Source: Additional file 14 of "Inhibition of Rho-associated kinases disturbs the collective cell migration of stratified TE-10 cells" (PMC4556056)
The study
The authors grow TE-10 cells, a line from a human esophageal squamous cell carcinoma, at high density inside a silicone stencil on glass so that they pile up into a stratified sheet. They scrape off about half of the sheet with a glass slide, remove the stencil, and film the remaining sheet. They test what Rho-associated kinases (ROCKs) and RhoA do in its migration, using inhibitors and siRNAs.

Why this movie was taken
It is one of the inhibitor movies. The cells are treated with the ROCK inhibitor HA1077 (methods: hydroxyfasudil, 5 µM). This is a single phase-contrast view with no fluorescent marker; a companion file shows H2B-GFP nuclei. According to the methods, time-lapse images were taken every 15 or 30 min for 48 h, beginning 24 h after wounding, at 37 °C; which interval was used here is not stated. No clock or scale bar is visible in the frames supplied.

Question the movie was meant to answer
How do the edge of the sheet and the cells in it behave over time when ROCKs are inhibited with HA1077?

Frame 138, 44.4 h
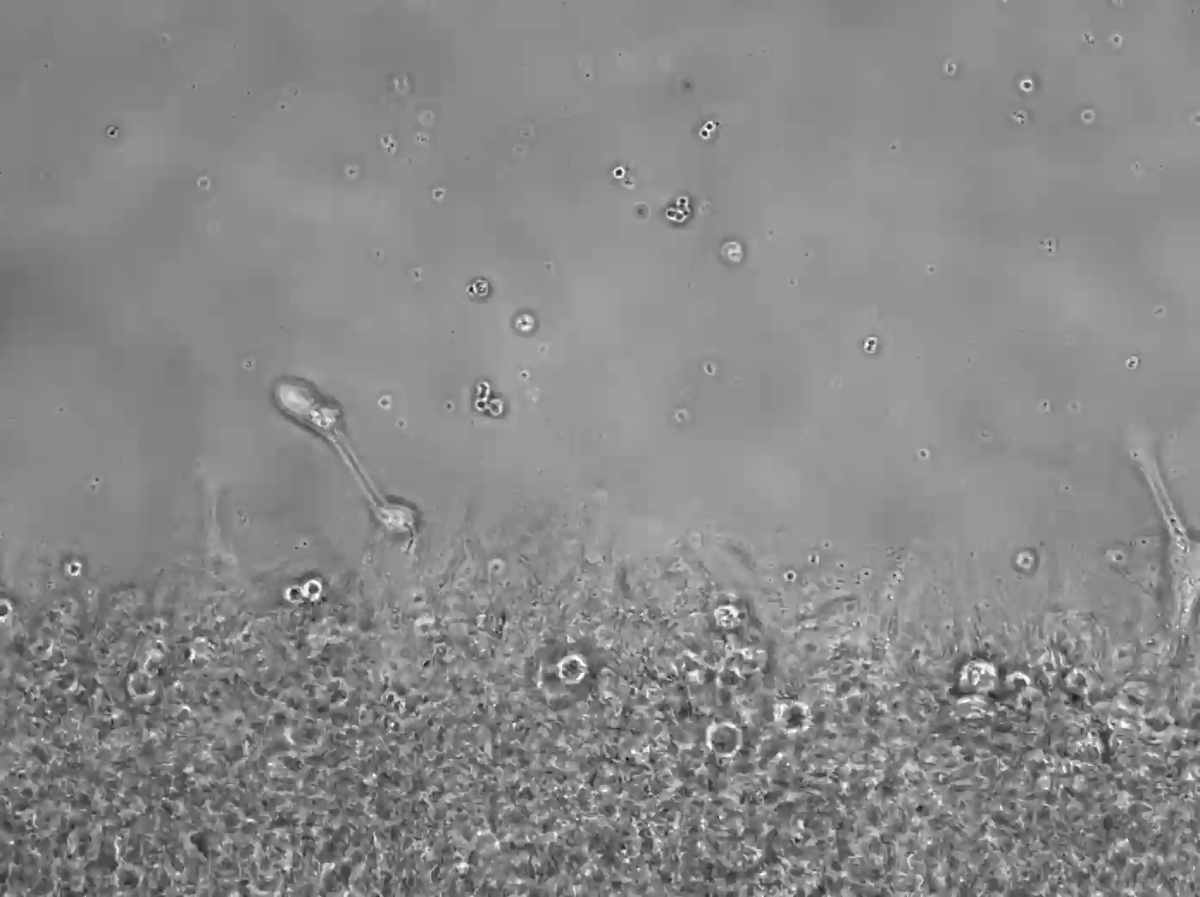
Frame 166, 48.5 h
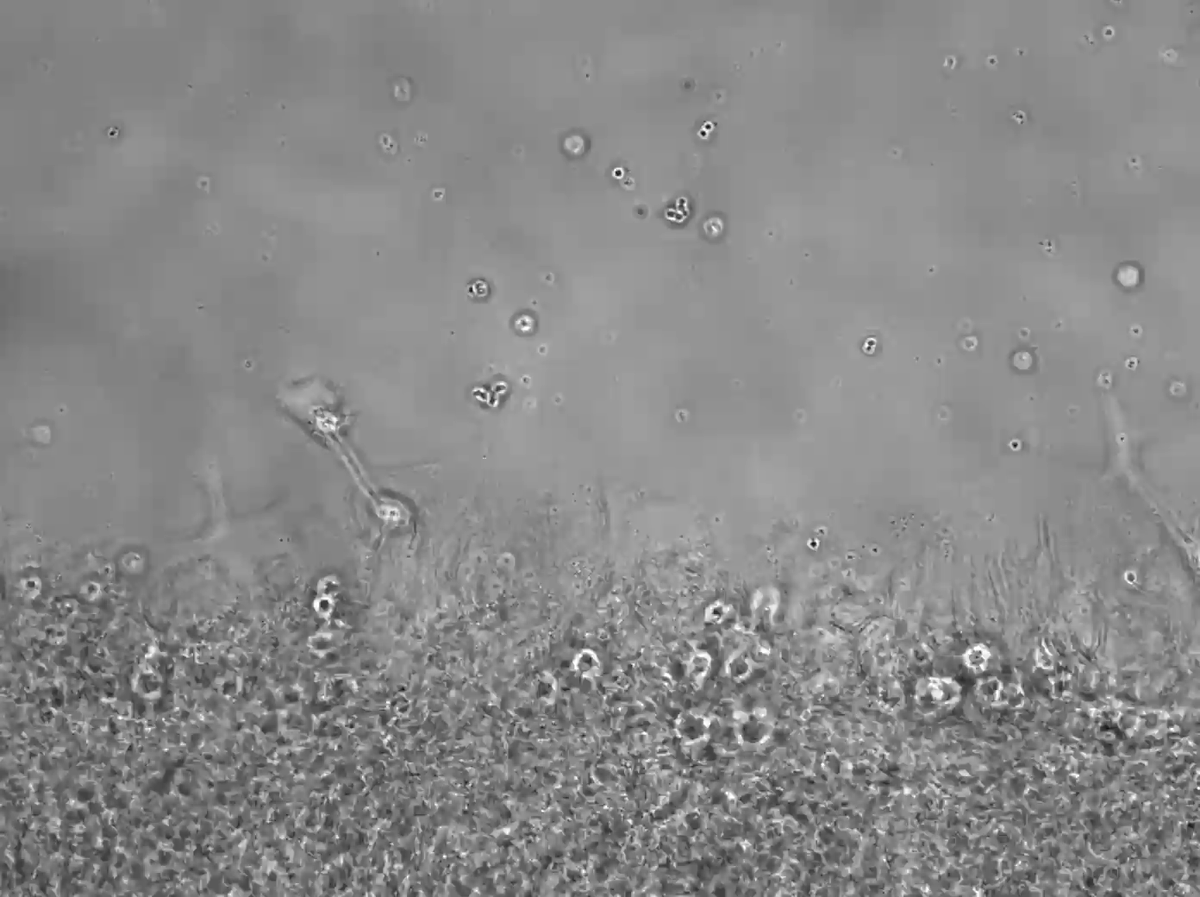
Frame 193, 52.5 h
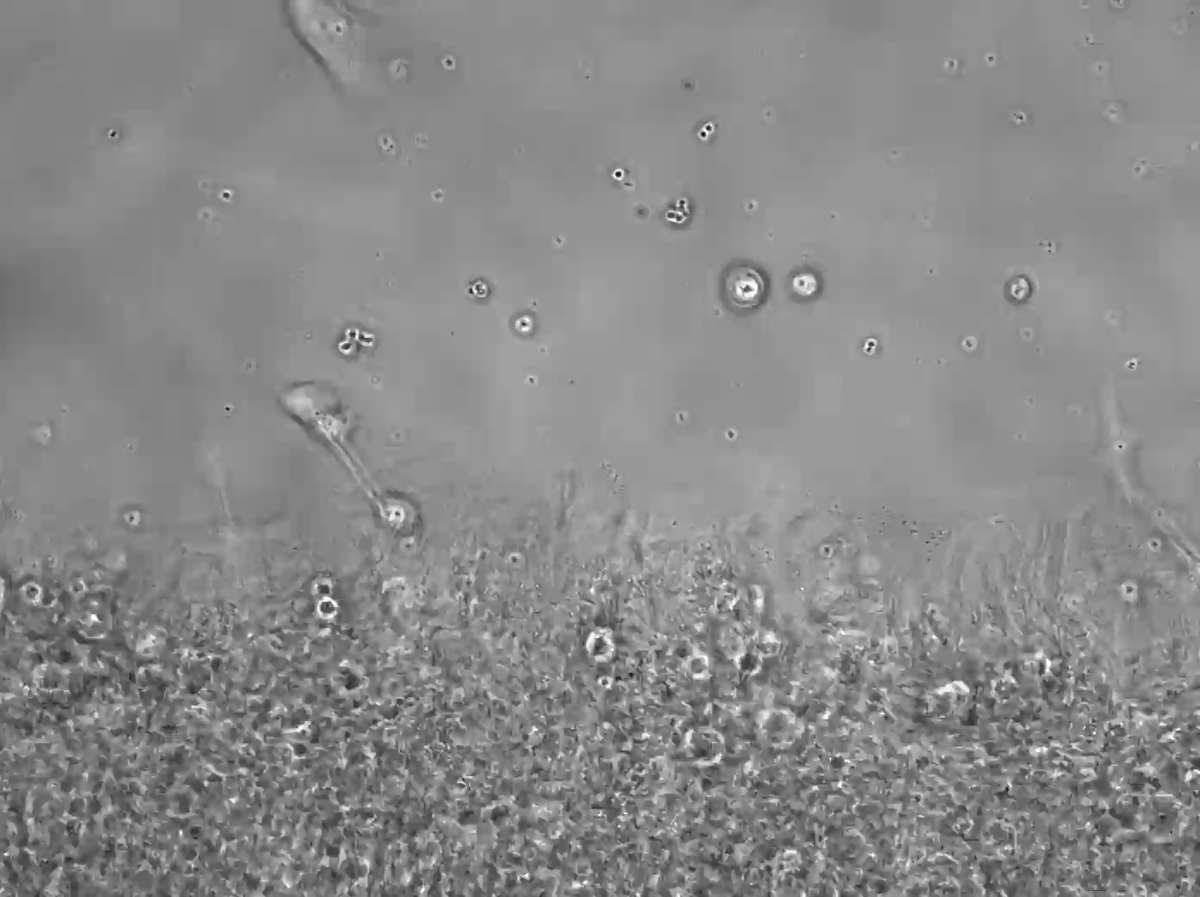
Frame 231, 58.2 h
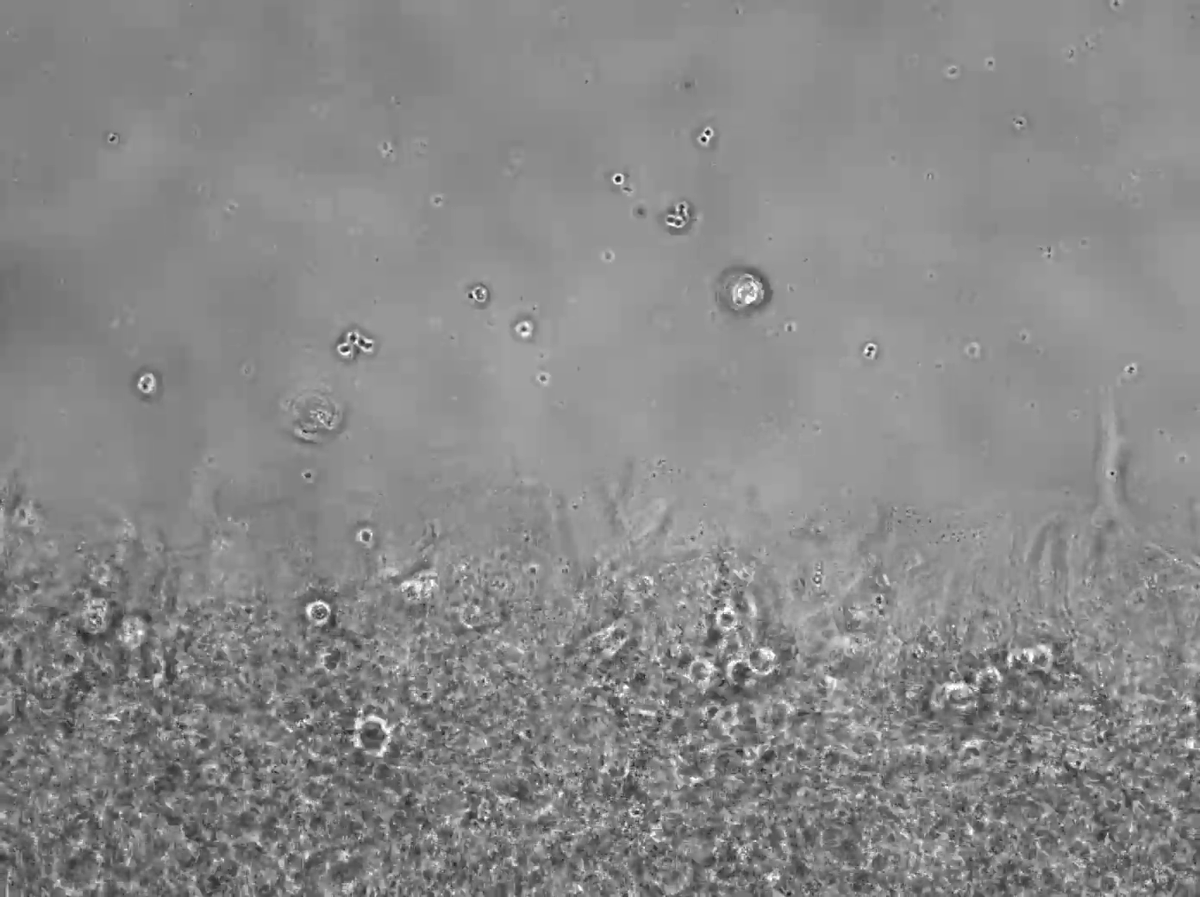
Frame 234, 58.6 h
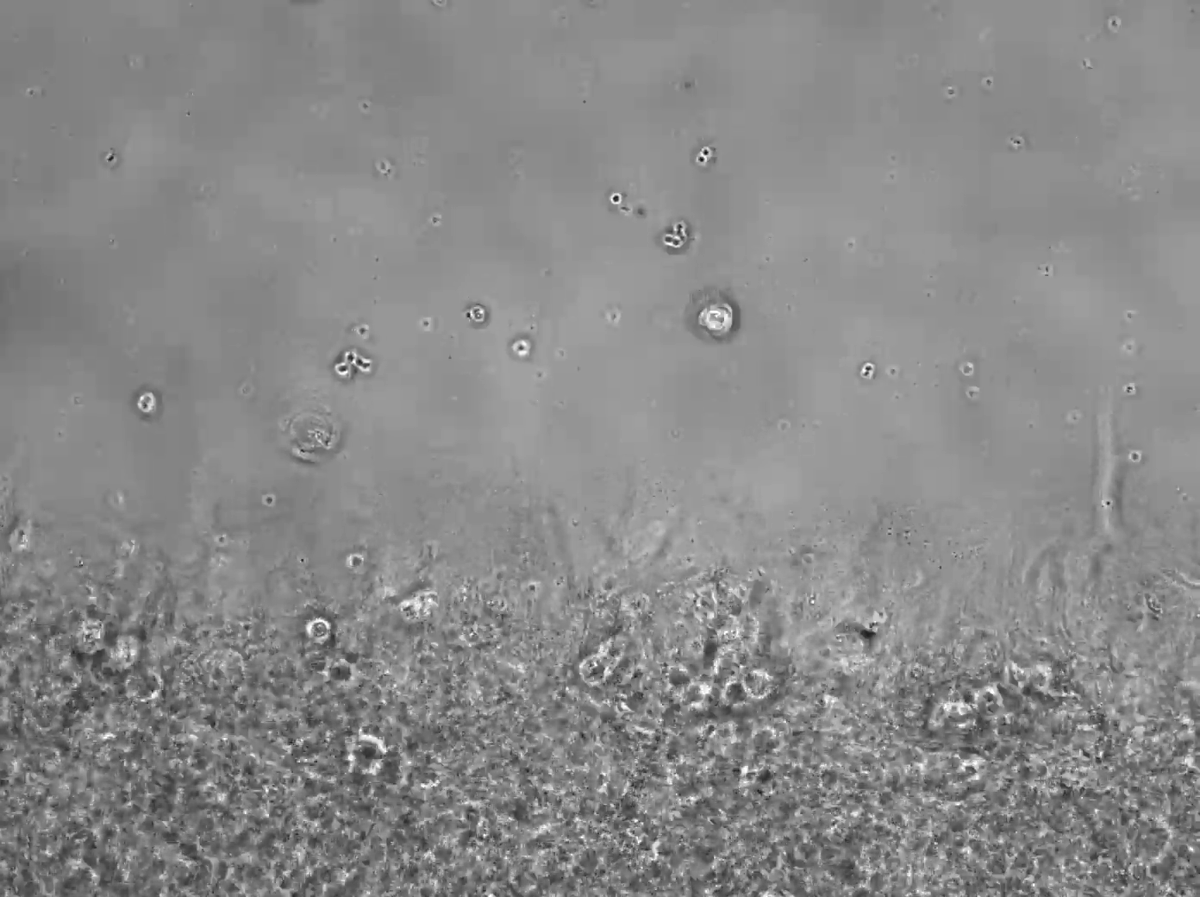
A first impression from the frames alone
A long-stationary cluster on the glass moves toward the fan head shortly before the stem breaks. Seen: a small lobed cluster holds its place from the first frames to 48.5 h. At 50.0 h it lies partway toward the fan-tipped head, and by 51.3 h it is close to it; it then stays there to 72.0 h. The shift is several rounded-cell diameters along a nearly straight path, while other specks nearby do not move. The earlier notes do not report it. The head compacts by 52.5 h and the stem breaks by 54.0 h. Inference: the cluster may have been pulled by an unresolved strand or filopodium from the head, may contain a living cell that crawled, or may simply have come loose and been caught on sticky material. The order of events could be coincidence. It also matters technically: if this cluster served as a glass reference, motion measured over 48.5-52.5 h would be biased.

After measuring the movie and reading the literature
A loose debris clump tumbled across the glass
In one movie, one small clump, probably debris, shifted and tumbled about three of its own widths over bare glass and stuck again near, but not visibly touching, a stretched cell whose stalk disappeared three hours later; what moved it was not seen and a link between the two events is not supported.

What moved the clump cannot be tested here: images are 30 min apart, with no flow tracer or membrane dye. The claim concerns one clump making one move in one movie.

That move is real. Corrected against six specks, a three-lobed clump stays at (487,401) until 47.5 h, turns and shifts about 10 px at 48.0 h, turns again at 49.5 h, then takes two long steps to (356,341) at 50.5 h and stays. The net shift is about 144 px, three clump widths. Of 28 specks, 23 could be followed through the hop: 19 moved under 5 px, four moved 5-11 px. So it is not drift; equally, there is no direct sign of flow, which counts against a simple current. Shape matching falls during the move, so identity rests on the lobed form followed by eye.

The proposed link with the fan-tipped cell is weak. The clump had already pivoted about 90 degrees by 27.5 h and turned again by 30 h. It re-orients as a body while travelling, which suggests tumbling. It does come nearer the head: the gap falls from about 93-103 to 24-26 px. But it then stays at 24-26 px in the images measured to 53.5 h, its path is about 24 degrees off the line to the head, and the stem vanishes three hours or more after it settled, between 53.5 and 54.0 h. No strand is visible between them. A thin line that appears beside the stem at 48.0 h points elsewhere. A strand too fine or brief for this movie remains possible.

The clump has no nuclear GFP above background at eight of eight times, while the same measure finds a nucleus in the fan cell and a rounded body on the glass. This makes a live labelled cell unlikely, not an unlabelled one.

Other loose bodies swing, land and leave in this movie. In one of three other phase movies, with Y27632, one body that had rested over 20 h pivoted, hopped about 48 px and stuck again, with no fan cell beside it. Two vehicle controls gave no verified hop, but the automated search failed to return the known move, so that absence carries no weight.

I conclude that a weakly held clump, probably debris, tumbled and re-stuck; passivity and cause are inferred. Pivoting before release from glass is known for colloids (PMC10620997). The source passages and HA1077 panels do not report the move. Use: do not take this clump as a fixed reference between 47.5 and 50.5 h.

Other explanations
1. Pulled by an unresolved strand or filopodium from the head: about 8%. For: gap fell from about 93-103 to 24-26 px; no common motion of neighbours; a thin forked line appears beside the stem at 48.0 h, the same image as the first pivot. Against: that line points right, stops short of the clump and persists after it left; no strand joins head and clump after contrast enhancement; path about 24 deg off; gap constant at 24-26 px from 50.5 to 53.5 h. A strand below resolution, or made and lost within 30 min, is not excluded; the needed membrane dye does not exist here.
2. A live cell in the clump crawled: about 6%. For: neighbours still; weakly labelled cells possible. Against: no nuclear signal at 8 of 8 times, no visible lamella, shape largely kept, rest of over 17 h before (from 30 h) and 21 h after.
3. Swap of two particles: about 3%. Low fit during the move (0.57-0.78 at the large turns) is against identity; the lobed shape at intermediate positions is for it.
4. Stage drift: under 1%. A separate whole-field shift near 58.6 h moves everything.
5. Clump helped break the stem: about 1%. No contact seen, 3 h gap, n = 1, so coincidence cannot be tested.

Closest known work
Nearest opened: PMC10620997: particles held to glass at one end pivot in plane under flow and wash off. Same: pivoting before release. Differs: imposed flow, micron-sized prolate colloids, no re-sticking shown in the passages read.
PMC5349612 (opened): rolling cells have patchy adhesion and transient detachment and reattachment. Differs: seconds, P-selectin, imposed flow.
PMC13489309 (opened): rolling release with a spread of adhesion strengths. Differs: particle resuspension by air flow.
PMC7996888 (opened): dead-cell pieces in the wound gap disturb edge detection; closest setting, no tumbling clump in the passage read.
PMC5299216 (opened): beads on a lamellipodium move rearward at 46.6 nm/s, only slightly slowed by Y-27632; the rival mechanism, which needs cell contact.
PMC2518865, PMC6689027: search results only.
Left as new: only one more example, in a wound assay, of a weakly held body relocating. No new mechanism.

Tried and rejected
Repeated frames: reduced to 96 images. Drift: corrected. Strand search: only the unrelated line beside the stem; its sensitivity to finer strands was not established. GFP: clump negative, positive controls found. Automated hop search: it failed its own positive case (it did not return the known 144 px move; the first pivot scored 0.59), so its lack of hits means nothing; several hits in the Y27632 and control movies were bodies wobbling in place. The Y27632 hop was found by eye and then measured. Control candidate rejected as gradual motion at the sheet. Drug and control rates were not compared. In a check the head outline merged with the sheet in some images, so the gap there is to the nearest structure joined to the head.

